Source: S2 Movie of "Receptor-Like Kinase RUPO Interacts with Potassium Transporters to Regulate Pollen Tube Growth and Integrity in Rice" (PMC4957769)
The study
The authors investigate RUPO, a rice receptor-like kinase of the CrRLK1L subfamily picked out from earlier pollen transcriptome data. They make mutants, including CRISPR-Cas9 knockout lines, and test what the gene does in pollen, in vitro and in the pistil.

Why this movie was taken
It is part of the in vitro pollen germination assay, and is the mutant counterpart of S1 Movie (wild type). Pollen is rupo, apparently from a homozygous bi-allelic CRISPR plant as in the related figure; which CRISPR line is not stated. Grains from just-opened florets were shed onto a slide pad of solid germination medium (0.8% low-gelling agarose with boric acid, calcium nitrate, vitamin B1, PEG4000 and 250 mM sucrose, pH 5.8); the assay was run at 28–30°C. Single panel, transmitted light, no fluorescent marker or stain described. The round dark bodies are pollen grains. The printed clock is in minutes:seconds, 00:00 to 08:04; 100 frames, so about 5 s apart on average. No scale bar; magnification not stated.

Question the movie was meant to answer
What do rupo pollen grains do during their first minutes on germination medium, and when?

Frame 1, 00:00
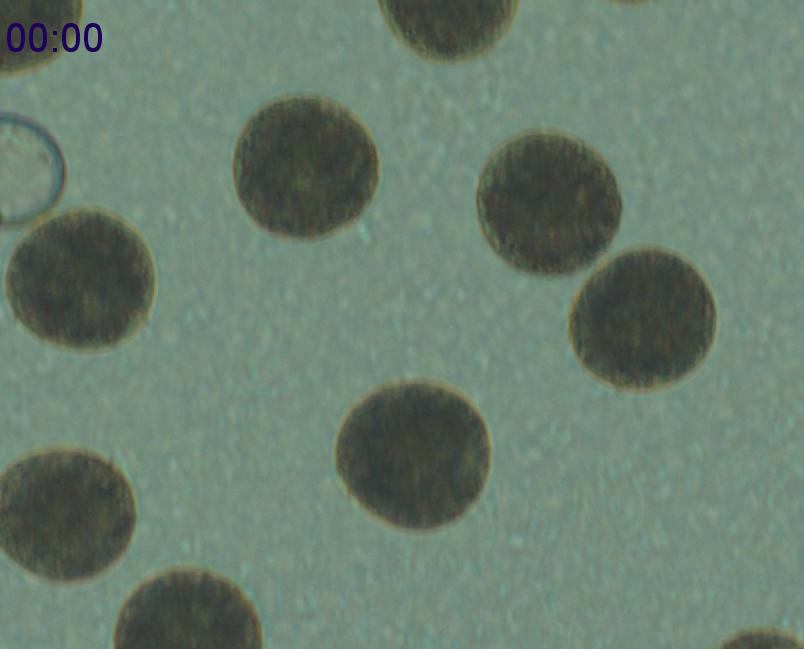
These are mature rice pollen grains, each a large vegetative cell that carries two sperm cells and is packed with starch, which probably makes the grains nearly opaque in transmitted light. A sporopollenin exine encloses each cell, with a thinner intine beneath it, interrupted by a single aperture where the tube can emerge. On a compatible stigma, rice pollen hydrates and germinates within minutes. Here the medium replaces the stigma: water enters and raises turgor, sugar and PEG restrain that uptake, and calcium and borate support tip secretion and pectin cross-linking.

A tube forms only if wall delivery and loosening at the aperture stay balanced against turgor. In Arabidopsis, the pollen CrRLK1L receptors ANXUR1/2 help keep that balance, and pollen lacking both bursts soon after germinating. The experiment asks whether grains without RUPO can stay intact, germinate and sustain a tube.

At 00:00 the grains are plump, rounded and evenly dark to their edges, so they look well filled and already largely hydrated; losing RUPO has evidently not prevented starch filling. No grain shows a tube or spilled cytoplasm. The one transparent, thin-rimmed body may be an empty grain or a bubble; its origin predates the movie.

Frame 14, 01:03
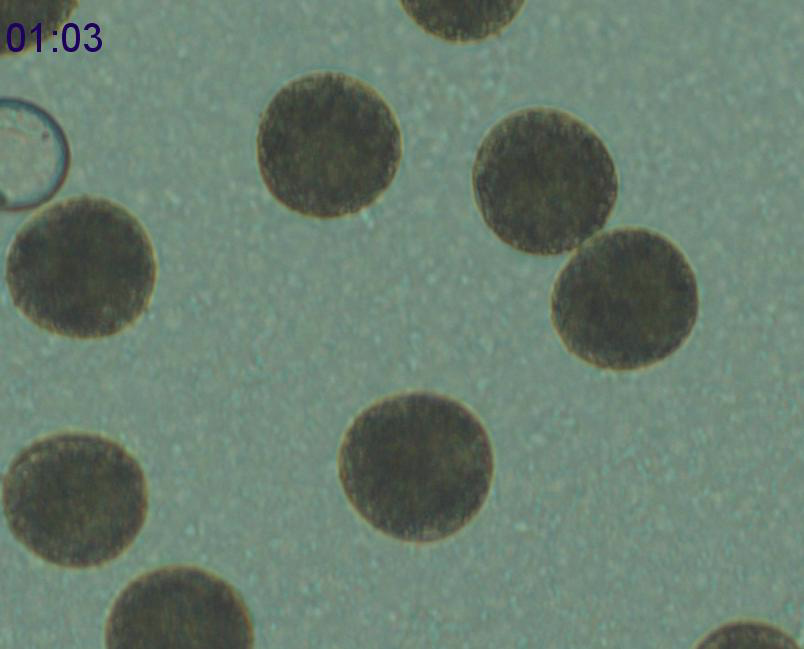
The rupo grains stay intact and ungerminated through their first recorded minute. No tube emerges and no cytoplasm escapes, so at no grain has the aperture wall visibly yielded, either as controlled outgrowth or as rupture.

Grain diameters stay essentially constant, which supports the earlier reading that most hydration was over before recording began. Net water entry is now probably small, with turgor held by the stiff wall and limited by the sugar and PEG outside. In germinating pollen generally, this outwardly quiet phase is when calcium gradients, actin and secretory vesicles become organised toward the aperture; whether rupo grains are doing this cannot be seen through their starch. The granules look crisper at the grain edges, but this follows focus and is not evidence of starch breakdown.

The grains shift and two neighbours come into contact, most likely through passive drift on the wet surface. A minute without tubes is too short to call a germination defect.

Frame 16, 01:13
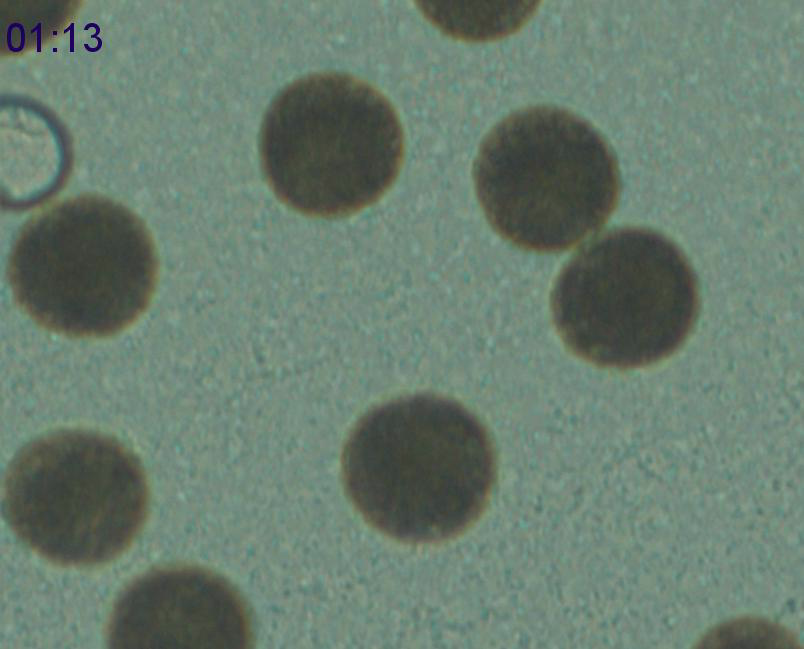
The rupo grains remain intact and ungerminated over these ten seconds. Every grain keeps its diameter and smooth outline, with no bulge that would mark an aperture giving way and no cytoplasm escaping, so the vegetative cells' turgor is still contained by their walls. The starch granules at the grain edges blur again, but the whole field does so together, including the transparent body, so this is a focus shift rather than any change in the starch or wall.

The two touching grains stay in contact without further movement or visible growth at the junction, which fits passive settling. Any preparation for germination, such as vesicle delivery to the aperture, would be hidden inside the opaque cells, and an aperture facing up or down could conceal a very small bulge. The interval therefore extends the quiet phase but does not yet separate a delay from a failure to germinate.

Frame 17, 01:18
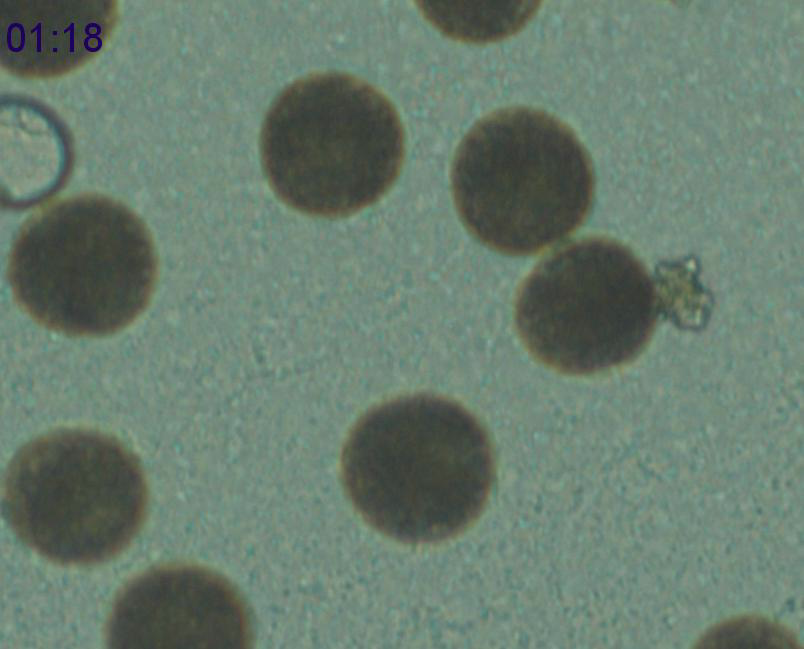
One rupo grain has ruptured without a visible tube. The lower grain of the touching pair was smooth-walled five seconds ago and now has a lumpy, irregular mass outside a narrow site on its free side. The mass lacks the smooth, parallel walls of a tube and appeared far faster than tip growth could build one, so it is most likely cytoplasm with starch, driven out by turgor.

The burst grain has moved away from the ejected material, as recoil would predict, and its neighbour shifts with it. It is slightly smaller but still dark, so most starch remains inside as pressure falls. The breach is probably the aperture, where the intine gave way before controlled outgrowth began.

This resembles the bursting of *anxur1/2* pollen and fits weakened wall control without RUPO. Osmotic bursting also occurs in normal pollen in vitro, however, and the other grains fully in view remain intact, so one rupture is only suggestive.

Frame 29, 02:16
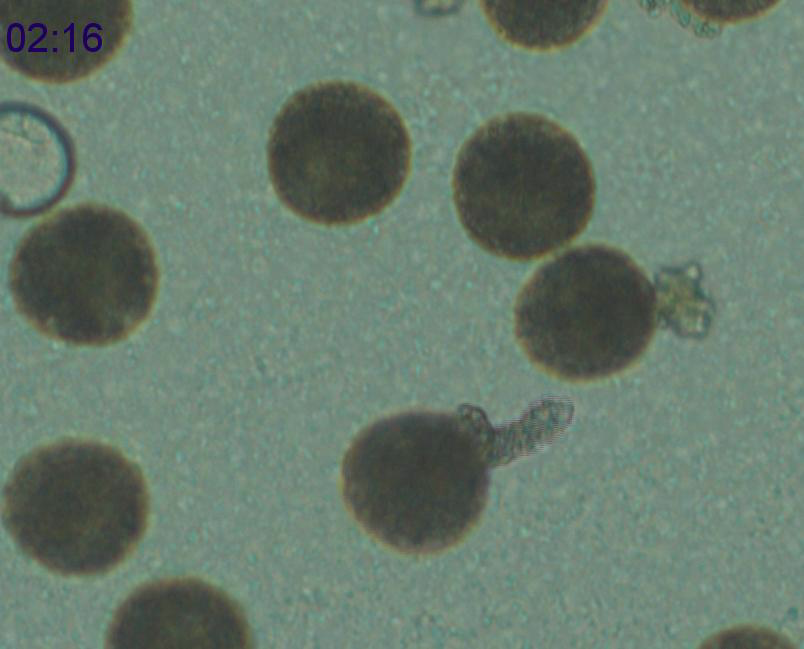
Rupture is now recurring among the rupo grains. The isolated grain below the touching pair kept a smooth outline at 02:12, yet by 02:16 it is driving a granular jet from one narrow site, probably the aperture, and is already about 5% narrower. The jet is elongated like a tube, but it formed in under five seconds, lacks a clear smooth wall and has a lumpy mass at its base, so it is most likely cytoplasm and starch forced out by turgor. Its comb-like edges indicate that it was still moving during exposure.

A grain at the upper edge of the field probably burst too: at 01:28 it was caught moving, and by 01:32 it had jumped sideways, with material left on the side it moved from. Granular material also appears along its neighbour's flank by 01:38, though its source is unclear.

The first burst grain ejects nothing more, which suggests one rapid pressure release, perhaps followed by plugging. Repeated, staggered bursting strengthens the case for weak wall control at the aperture, but several grains remain intact, and the wild-type comparison is needed to exclude osmotic stress from the medium.

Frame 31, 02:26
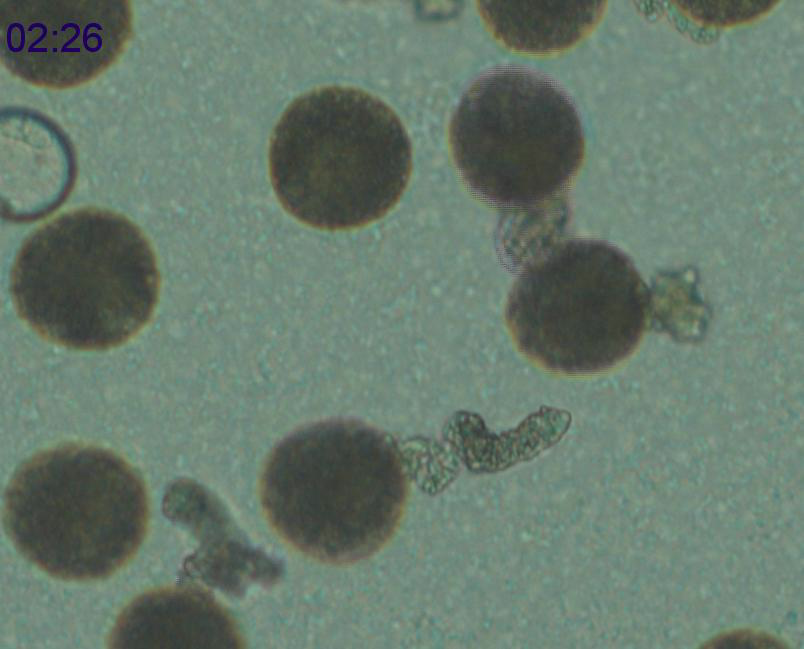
Bursting is accelerating among the rupo grains: two more rupture within ten seconds, again without a preceding tube. By 02:21 the upper grain of the touching pair has expelled granular cytoplasm into the gap beside its neighbour. It is pushed away and looks slightly smaller, so it is the likely source rather than the already burst grain. By 02:26 a branched, lumpy mass lies against the grain at the lower edge of the field, which probably released it, although the breach itself is not visible.

The grain that was jetting at 02:16 keeps discharging. It recoils from its first plume, then extrudes a second granular clump behind it, so turgor is released in stages here, unlike the single release seen in the first burst grain. Temporary clogging of the breach by starch could produce such pulses.

The staggered timing probably reflects grain-to-grain differences in turgor and aperture strength. The upper central grain and the two along the left side remain intact and tubeless.

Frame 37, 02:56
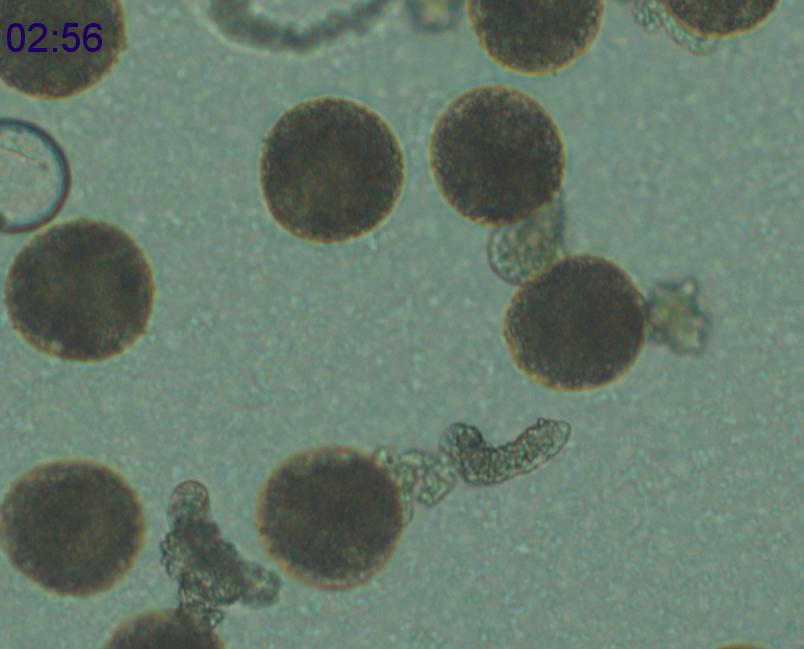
The burst rupo grains have finished most of their pressure release, and no further grain fully in view ruptures, so the acceleration noted at 02:26 did not continue. The isolated burst grain is pushed slightly farther from its plume by about 02:36, with more granules at its breach, which suggests a last weak pulse. The lower grain also recoils a little as its mass becomes more compact and granular, though sharper focus contributes. Both then stay nearly still, consistent with spent turgor or starch-plugged breaches.

The upper grain of the pair holds a short granular column with a smooth, rounded end. This could be cytoplasm under a surface film or membrane, or a bulge of stretched intine; it does not lengthen, so it is not behaving as a growing tube.

A long, curved granular strand enters at the upper edge by 02:36, beyond what field drift explains, probably from another ruptured grain out of view. The central and left-hand grains remain intact and tubeless.

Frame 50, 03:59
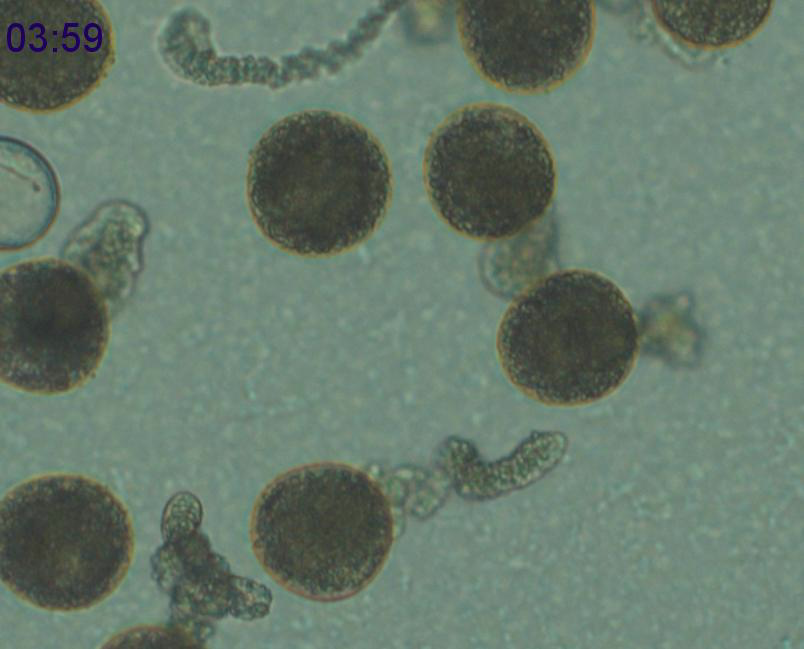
Another rupo grain bursts after more than a minute without a rupture among the grains fully in view. The upper of the two intact left-hand grains still has a smooth outline and no bulge at 03:54. By 03:59, one frame later, it has expelled a broad granular mass, recoiled from it and become about 8% narrower, as expected if turgor falls. The mass has a smooth outer margin over a granular core, probably cytoplasm held briefly by membrane or a stretched film of intine. It formed too fast for tip growth. Bursting this late suggests this aperture resisted longer, or that its wall weakened or its turgor rose gradually.

The isolated burst grain has gone on shrinking by a few percent since 02:56 without further ejecta, so fluid is probably still leaking out or being drawn off by the sugar and PEG. The touching pair barely changes, and its rounded column has not lengthened, further weakening the idea of a tube. The knobbly strand near the upper edge moves in slightly more than the field drifts, and its blunt end is now visible; slow extrusion or passive movement could explain this. The upper central and lower left grains remain intact and tubeless.

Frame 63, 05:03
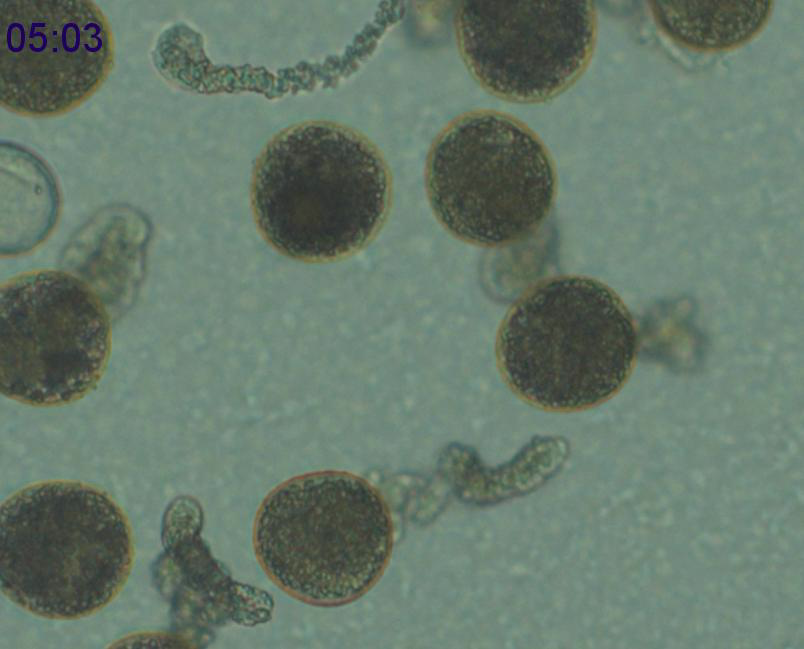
The upper central rupo grain, intact and tubeless until now, very probably loses pressure late in this interval. It keeps its diameter through 04:53, then within one five-second step, by 04:58, it is about 6% narrower, has jumped slightly, and shows a darker centre. Its neighbours do none of this, which argues against a focus change. The left-hand grain narrowed and darkened in the same way in the step when it burst. No ejecta are visible, so a breach on the face above or below the cell is my guess; rolling alone would not shrink a round cell this much.

The left-hand burst grain discharges no further, and its expelled mass holds its outline. Inside, its dark core gradually breaks into patches and coarse, clearer spots appear near the wall. Starch and cytoplasm are probably redistributing as the vegetative cell loses its organisation, perhaps with medium entering.

The other expelled masses do not lengthen, and the strand near the upper edge moves only slightly. The lower left grain alone among those followed from the start still looks intact, and it has no tube.

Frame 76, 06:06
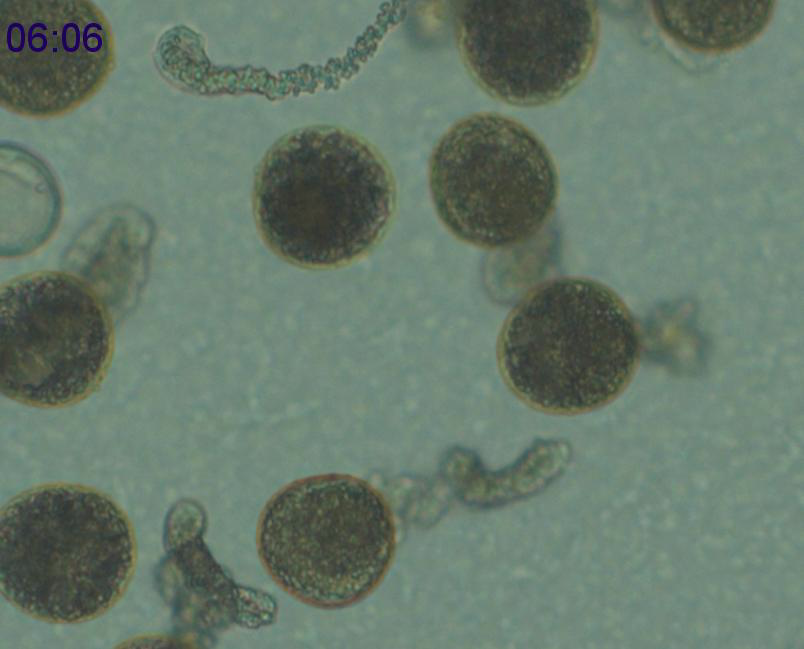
The upper central rupo grain was still releasing pressure after its abrupt shrinkage. At 05:12 this cell alone is smeared with comb-like edges while its neighbours stay sharp, so it jerked during the exposure; it then settles slightly toward the grains below, beyond the field drift. A uniform focus change would not move a single cell. No ejecta are visible, so a breach on its hidden face remains my guess. Its diameter hardly changes afterwards. A pale rim separates its dark contents from the wall, which could mean that the protoplast has pulled inward, but narrower rims also appear in the other grains, including the intact one, so focus explains at least part of it.

The left-hand burst grain keeps losing its internal order: a clearer patch opens in its starch-dark interior, consistent with starch settling or medium entering a cell without turgor. The isolated burst grain stops shrinking but looks slightly angular, and its contents thin along one side, so its wall is probably no longer held taut.

The expelled masses and strand do not lengthen, which fits inert cytoplasm rather than tubes. The lower left grain stays intact and tubeless at six minutes.

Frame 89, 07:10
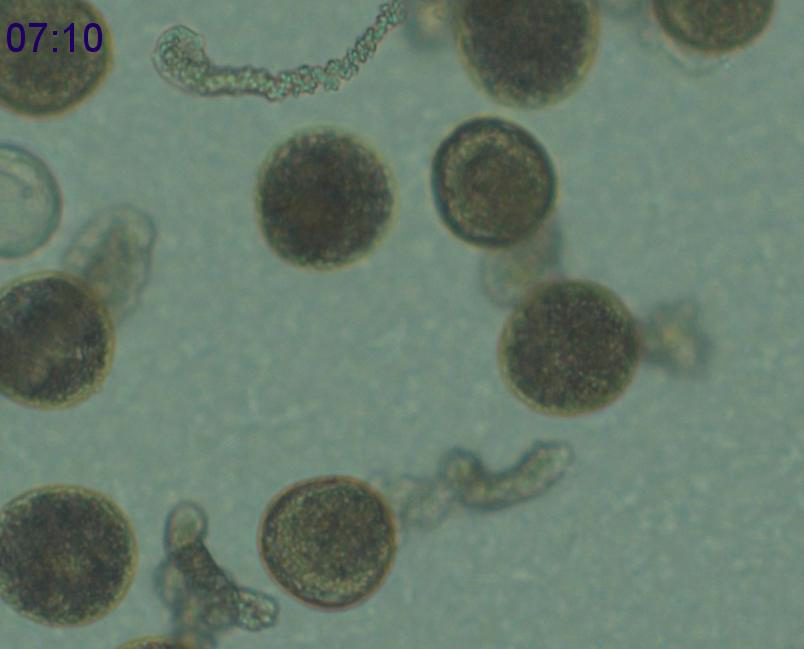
The upper rupo grain of the touching pair, which burst near 02:21, is now changing appearance long after its discharge, probably because its wall no longer has turgor behind it. From about 06:16 to 06:40 a darker central disc, a granular ring and a thick dark rim separate, then sharpen by 07:10, while the outline flattens and dents slightly on one side. Its diameter falls by no more than 1–2%, so this is a change of shape more than of size. My guess is that the wall is dimpling inward as remaining fluid leaks out or is drawn off by the sugar and PEG. Retraction of the protoplast inside the wall could look similar.

The isolated burst grain develops a weaker version, with a dark core, a pale granular crescent and a thicker rim on one side of its already angular outline. Focus drifts through this interval and may exaggerate the rims, but the first burst grain and the unruptured lower left grain show neither ring nor dark rim.

The left-hand burst grain's clearer patches keep rearranging, consistent with loose contents in a disorganised cell.

No grain fully in view newly ruptures, and the expelled masses and strand do not lengthen. The lower left grain still holds its rounded outline, without a tube, past seven minutes.

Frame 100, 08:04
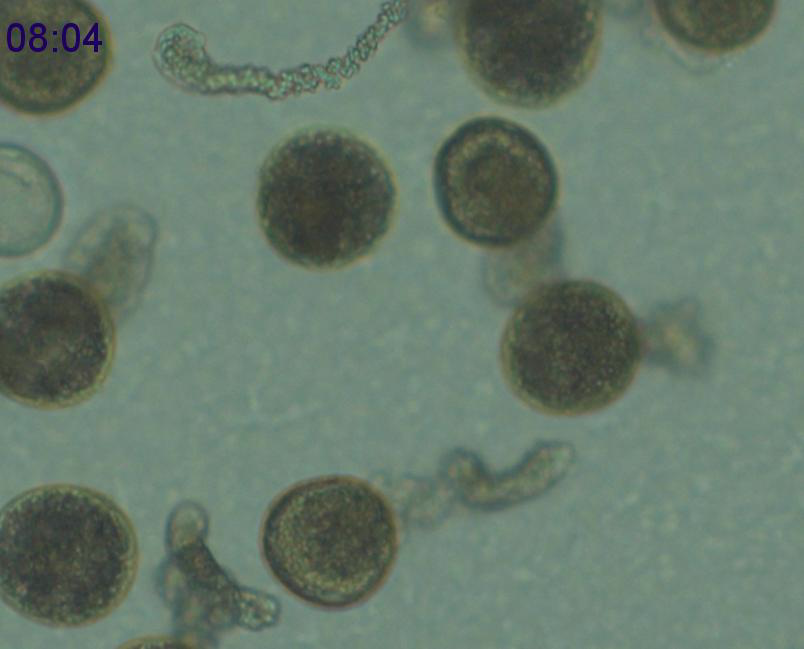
The rupo grains have reached a nearly static end state. The isolated burst grain keeps the same size and the same slightly angular outline, while the dark rim along one side thickens a little; the upper grain of the touching pair keeps its dented shape and rings. Slack walls that have settled after losing turgor would look like this, though drifting focus may account for the thicker rim. The left-hand burst grain's patches still shift, consistent with loose starch in a disrupted cell.

No new rupture is visible, and neither the ejecta nor the strand lengthens. The lower left grain remains rounded, without visible ejecta or a tube, although a short stub out of focus could be missed. Thus, among the six grains followed, four visibly burst from 01:18 onward, one very probably lost pressure, and none made a recognisable tube. In the matching wild-type movie, a first tube shows at about 04:30, most grains carry short tubes by 08:04, and no burst is visible by then. The comparison fits RUPO helping grains stay intact at germination onset, but it cannot say whether the mutant wall is too weak or the turgor too high, and eight minutes cannot settle the intact grain's fate.

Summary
A pollen grain germinates when turgor pushes out a tube at its single aperture while wall delivery and loosening stay balanced there. CrRLK1L receptors help keep this balance in Arabidopsis: pollen lacking ANXUR1 and ANXUR2 forms bulges and bursts (PMC3841104). The rupo grains began plump, apparently starch-filled and hydrated, and stayed quiet for just over a minute. At 01:18 the lower grain of the touching pair ruptured within one five-second interval, expelling granular cytoplasm from a narrow site. The isolated grain followed between 02:12 and 02:16 and the upper grain of the pair by 02:21; a grain at the lower edge probably burst by 02:26. After a pause, the upper left-hand grain burst between 03:54 and 03:59. The upper central grain very probably lost pressure between 04:53 and 04:58, shrinking about 6% in one step, and jerked again at 05:12, without visible ejecta. Recoil and diameter losses of roughly 3–8% at bursting fit turgor driving the discharge. Afterwards the ejecta stayed inert, contents became disorganised, and two burst grains slowly deformed. One followed grain, at lower left, stayed rounded and tubeless to 08:04.

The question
The movie answers this clearly for the grains shown: most rupo grains rupture within minutes, without a recognisable sustained tube. Of six followed grains, four visibly burst, by 01:18, 02:16, 02:21 and 03:59; one very probably lost pressure near 04:58, and one looked intact at 08:04. The 01:13–01:18 pair shows the first rupture; 02:12–02:26 shows the cluster and 03:54–03:59 the late case. In the S1 wild-type movie a first tube shows at about 04:30, most grains have short tubes by 08:04, and the only burst I saw came at about 10:41, from the tip of a tube. Rupture before a tube is therefore not the usual response in that assay, and most rupo bursts come earlier than the first wild-type tube. The cause is answered only partly: weak wall control at the aperture fits, but excess turgor would look the same. The sample is one field per genotype, the time since wetting is unknown, and eight minutes cannot settle the remaining grain's fate.

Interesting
1. Some ejecta keep tube-like shapes with smooth margins or rounded ends (02:56, 05:03). They may be cytoplasm held by membrane or stretched intine, or very brief tubes that failed. I am unsure which, but wild-type tubes are narrower, smooth and take minutes to lengthen. High-speed imaging with membrane, pectin and callose stains could tell.

2. The isolated grain discharged in stages (02:16–02:26, perhaps to 02:36), whereas the first burst grain released one mass. Starch may temporarily clog the breach. The staging is fairly clear, the mechanism a guess. Faster imaging of the breach, and comparison with starch-poor pollen, would test it.

3. Two burst grains kept changing after discharge: the isolated grain shrank another 3–5% between 02:56 and about 05:00 and became slightly angular, and the upper grain of the pair gained rings and a dent from about 06:16. The wall may buckle as water leaves, or the protoplast may retract. The shrinkage and dent are moderately certain, their cause less so, and focus drift affects the rims. Optical sectioning with wall and membrane dyes, while varying external osmolarity, could separate these.

